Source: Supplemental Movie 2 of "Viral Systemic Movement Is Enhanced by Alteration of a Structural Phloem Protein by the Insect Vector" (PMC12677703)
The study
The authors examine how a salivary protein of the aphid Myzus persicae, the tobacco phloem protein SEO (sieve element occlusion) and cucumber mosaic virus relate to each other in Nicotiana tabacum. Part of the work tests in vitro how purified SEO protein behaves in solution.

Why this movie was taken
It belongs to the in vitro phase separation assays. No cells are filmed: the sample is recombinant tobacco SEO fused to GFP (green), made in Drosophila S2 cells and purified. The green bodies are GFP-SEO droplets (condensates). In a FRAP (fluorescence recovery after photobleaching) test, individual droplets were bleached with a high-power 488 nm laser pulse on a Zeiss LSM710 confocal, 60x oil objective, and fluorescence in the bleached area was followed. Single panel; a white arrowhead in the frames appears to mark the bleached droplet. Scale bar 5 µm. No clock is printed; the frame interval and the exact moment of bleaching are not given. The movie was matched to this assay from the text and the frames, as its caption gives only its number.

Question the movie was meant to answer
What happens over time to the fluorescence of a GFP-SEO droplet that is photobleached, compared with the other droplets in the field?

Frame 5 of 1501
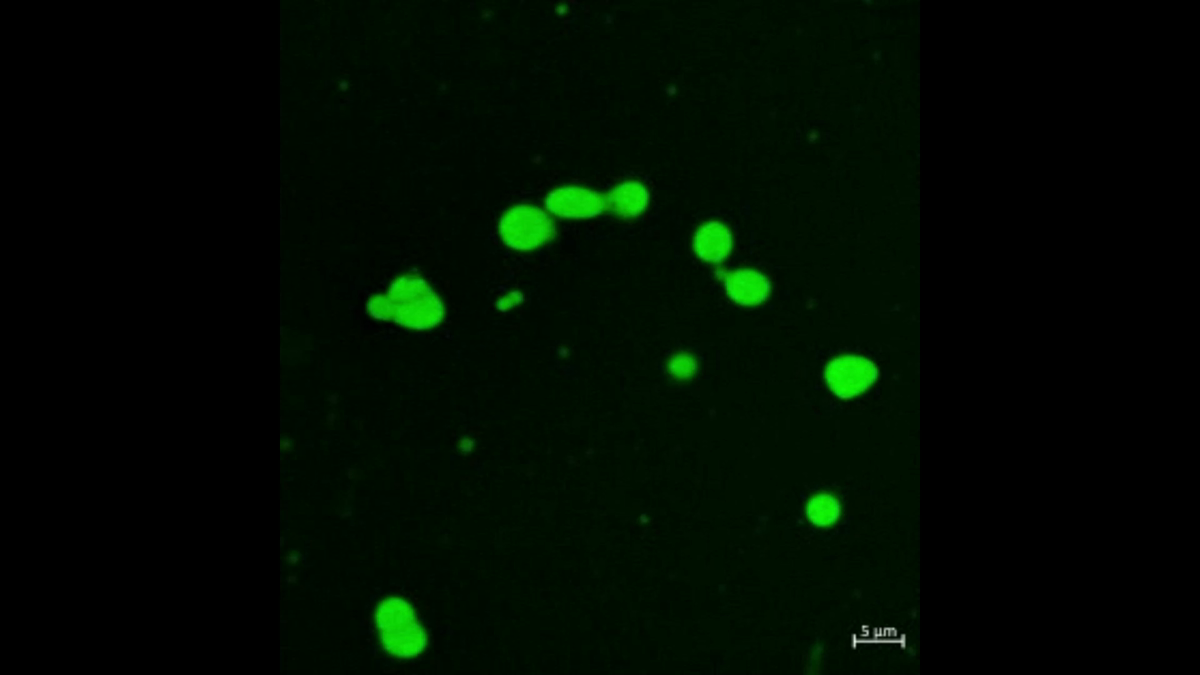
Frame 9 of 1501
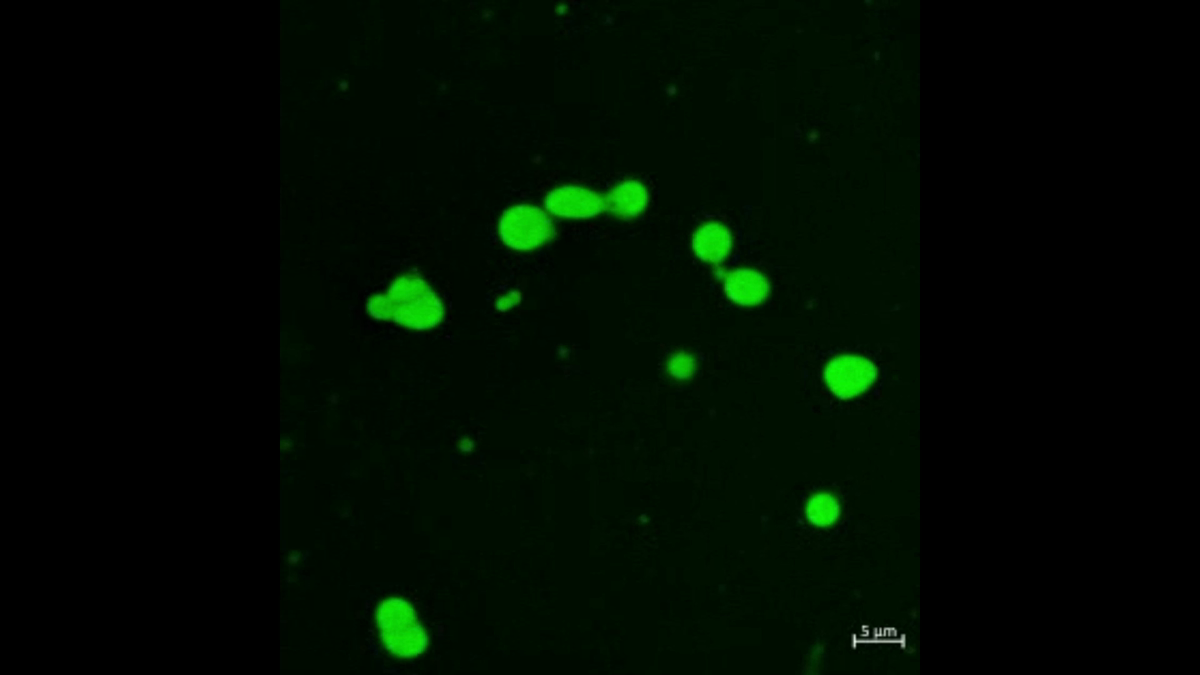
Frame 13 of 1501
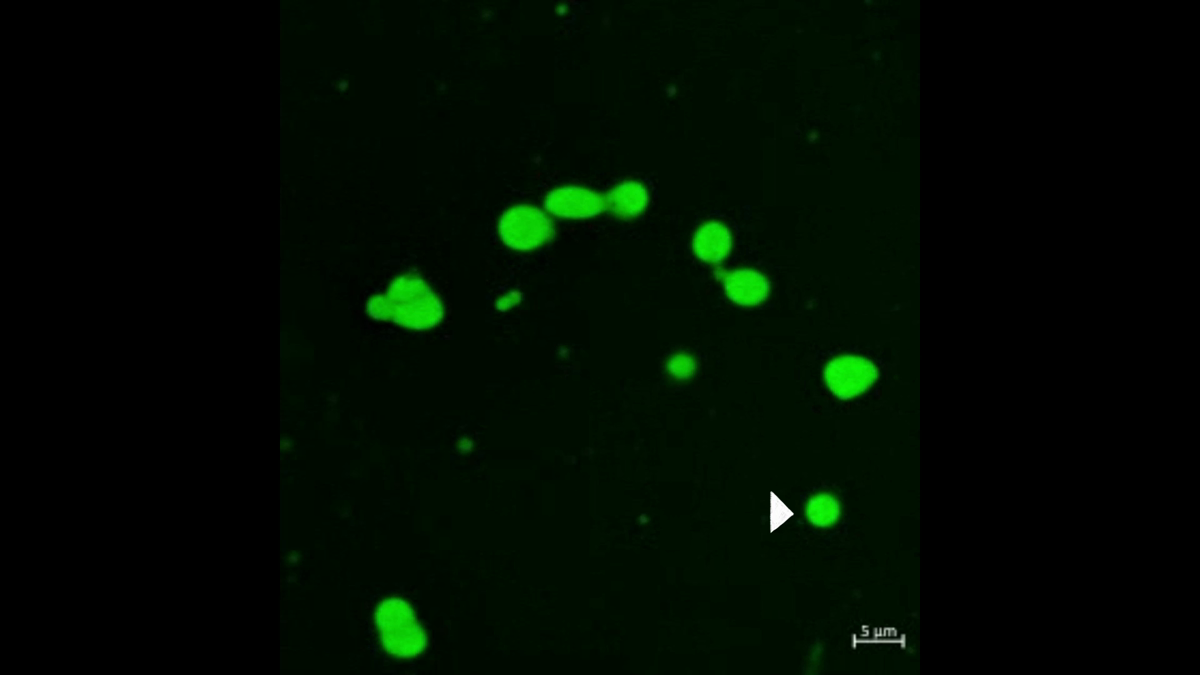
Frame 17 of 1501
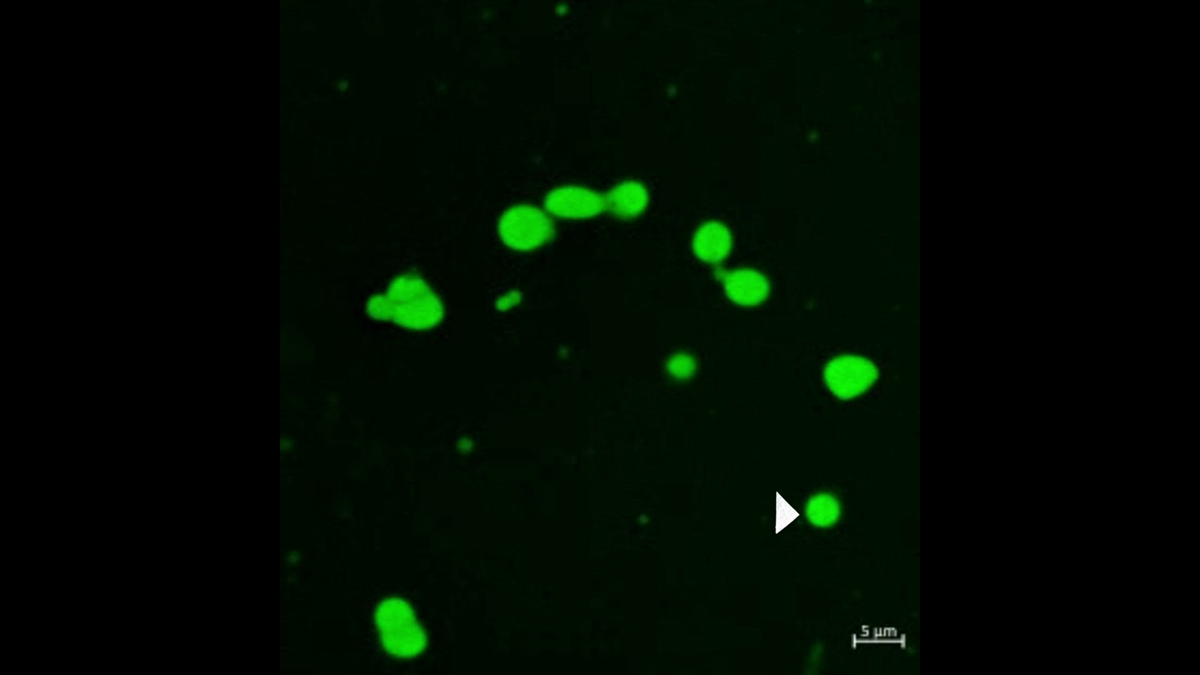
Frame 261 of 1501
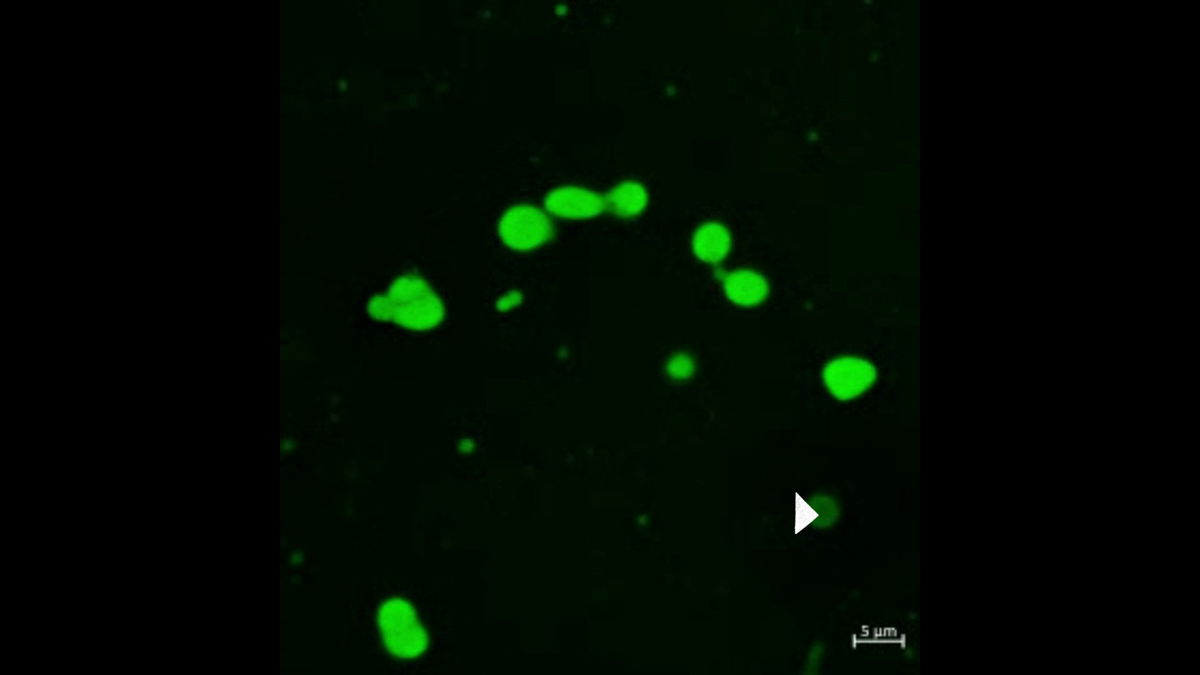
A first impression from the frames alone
A dark halo in the solution lasts for hundreds of frames, unlike freely diffusing protein. Seen: frame 43 shows a dark zone much wider than the droplet. It is still visible at frames 86-214, and the kymograph line beside the target turns dark in one step and then lightens gradually. Established: freely diffusing protein should cross a few micrometres in well under seconds to a few seconds, although the frame interval here is unknown. Inference: the haze may not be free monomer. It could be slow SEO assemblies, a film stuck to the glass, or glow from out-of-focus material bleached by the laser cone. If it is a slow pool of SEO oligomers, the solution itself is structured and may limit the droplet's recovery. Compression makes faint levels step, so the existence of the halo is safer than its kinetics.

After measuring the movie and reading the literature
Slow-refilling dark halo around a bleached protein droplet
In the one movie available, bleaching a single GFP-SEO droplet also blacked out the faint green haze around it to about 8 µm, and the haze took tens of seconds to return, too slow for freely diffusing single proteins, for a reason the movie cannot settle.

This rests on one bleached droplet in one movie. The cause of the halo could not be tested: there is no z-stack, bleach-area record, droplet-free bleach or free-GFP control, and the only other movie is unrelated.

The halo itself is clear. Before the bleach the haze is flat at 15-16 grey levels from 3 to 12 µm, so it is not droplet glow. At frame 31 it drops in one scan to a tenth or less out to about 5 µm, with half-depth at about 8 µm, in a near-circular shape. The droplet radius is about 1.8 µm.

The time base can be inferred. The picture changes every six frames, and Fig S8d shows this field at 0, 5 and 250 s, so one scan is about one second. The haze at 4 µm is back to 0.12 after 10 s, 0.34 after 20 s and 0.57 after 45 s. Rings around unbleached droplets show no dip through frame 301, but drift later, so I do not rely on the late plateau.

Free protein does not fit. With an assumed D of 50 µm²/s the dip would be 96% refilled at 10 s. The codec froze the halo from frame 31 to about 73. Allowing for that and for display gamma, the best D is 0.2-2 µm²/s, and 50 fits far worse each time.

What is the slow haze? I lean to a layer near the glass renewed by exchange (about 40%), because the inner zone refills more evenly than diffusion predicts. Slow assemblies in solution are close behind (about 30%). Against the layer, the ring at 10 µm loses signal as diffusion predicts, one faint spot at 9 µm did not dim, and far haze halves while spots sharpen. The two are not separated.

That the haze limits droplet recovery is not shown. Half-times are similar (25.5 s and 30 s), but over frames 31-73 the droplet climbs from 7 to 27 levels while the haze beside it stays near zero. The codec freeze and black clipping make this indicative only. The droplet fills rim first, which suggests supply from outside.

The paper shows the halo unmarked in its 5 s still; the passages read do not discuss it. The nearest paper opened describes dilute-phase protein sticking to glass. What remains new is a slow bleached halo in GFP-SEO haze: mainly a caution that this FRAP assay needs a background control.

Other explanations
1. Slow SEO assemblies in solution (the first reader's idea), about 30%. For: low apparent D; spread at 10 µm; clusters below saturation are known for other proteins. The tolerance test helps it: D near 2 means a radius near 0.12 µm (from a check scaling), too small to look grainy, so smoothness does not exclude it. Against: flat inner refill; no size measurement.
2. Slow refill exaggerated by codec and display clipping, about 15% as main cause. For: halo frozen from frame 31 to 73; a 3-level lag raises 4 µm recovery at 11 s from 0.15 to 0.35 and best D from 0.3 to 1. Against: free protein would be at 0.97; control rings stay near 1.
3. Monomer plume kept dark by bleached protein leaving the droplet, under 5%. A 1/r plume cannot remove over 90% at 5 µm around a 1.8 µm droplet (inferred).
4. Reversible GFP dark state, about 5%. A known FRAP artefact. It should recover in place; the outer-ring loss and the rim-first droplet (frame 130: 44 centre, 55 near rim) speak against it as main cause.
5. Loss of droplet flare: excluded by the flat pre-bleach profile.
6. Scans spaced too closely in time: unlikely, as Fig S8d gives a 250 s span.
7. Unknown or mixed, about 5%.

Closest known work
Nearest opened: PMC10888978 (passages): dilute-phase protein sticks to glass around condensates and adds background. Same: a surface pool near droplets. Left as new: a bleached halo in such a haze, for GFP-SEO, with a refill time.
PMC8580480 (passages): bleach geometry in the dilute phase, coverslip and neighbours affect boundary recovery. No slow haze in the passages.
PMC11424094 and PMC13645380 (passages): recovery limited by dilute phase, interface or interior; LAF-1 dilute D is 94 µm²/s, so fast, unlike here.
PMC4169462 (passages): reversible GFP photoswitching distorts FRAP.
PMC11116469 (opening only): clusters of FET proteins below saturation; closest to the slow-assembly reading.
PMC3700381, PMC3017817 (openings only): SEO biology, nothing on solution dynamics there.

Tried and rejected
Droplet glow as the haze (flat pre-bleach profile). Monomer at D=50, 20 or 5 µm²/s, also under gamma and codec-lag tests for D=50. Plume from the droplet. Pure diffusion versus in-place exchange: not separable. My earlier argument that assemblies must be half a micrometre and look grainy: dropped, because the tolerance test allows D up to 2. Spots inside the halo as a film test: one faint spot at 9 µm undimmed, the one at 6 µm spoiled by the arrow. Haze as bottleneck of droplet recovery: over frames 31-73 the droplet rises from 7 to 27 levels while haze at 3.5-5 µm shows 0.3-1.3. This speaks against it but is not decisive, because the codec froze the haze in that window and black may be clipped.

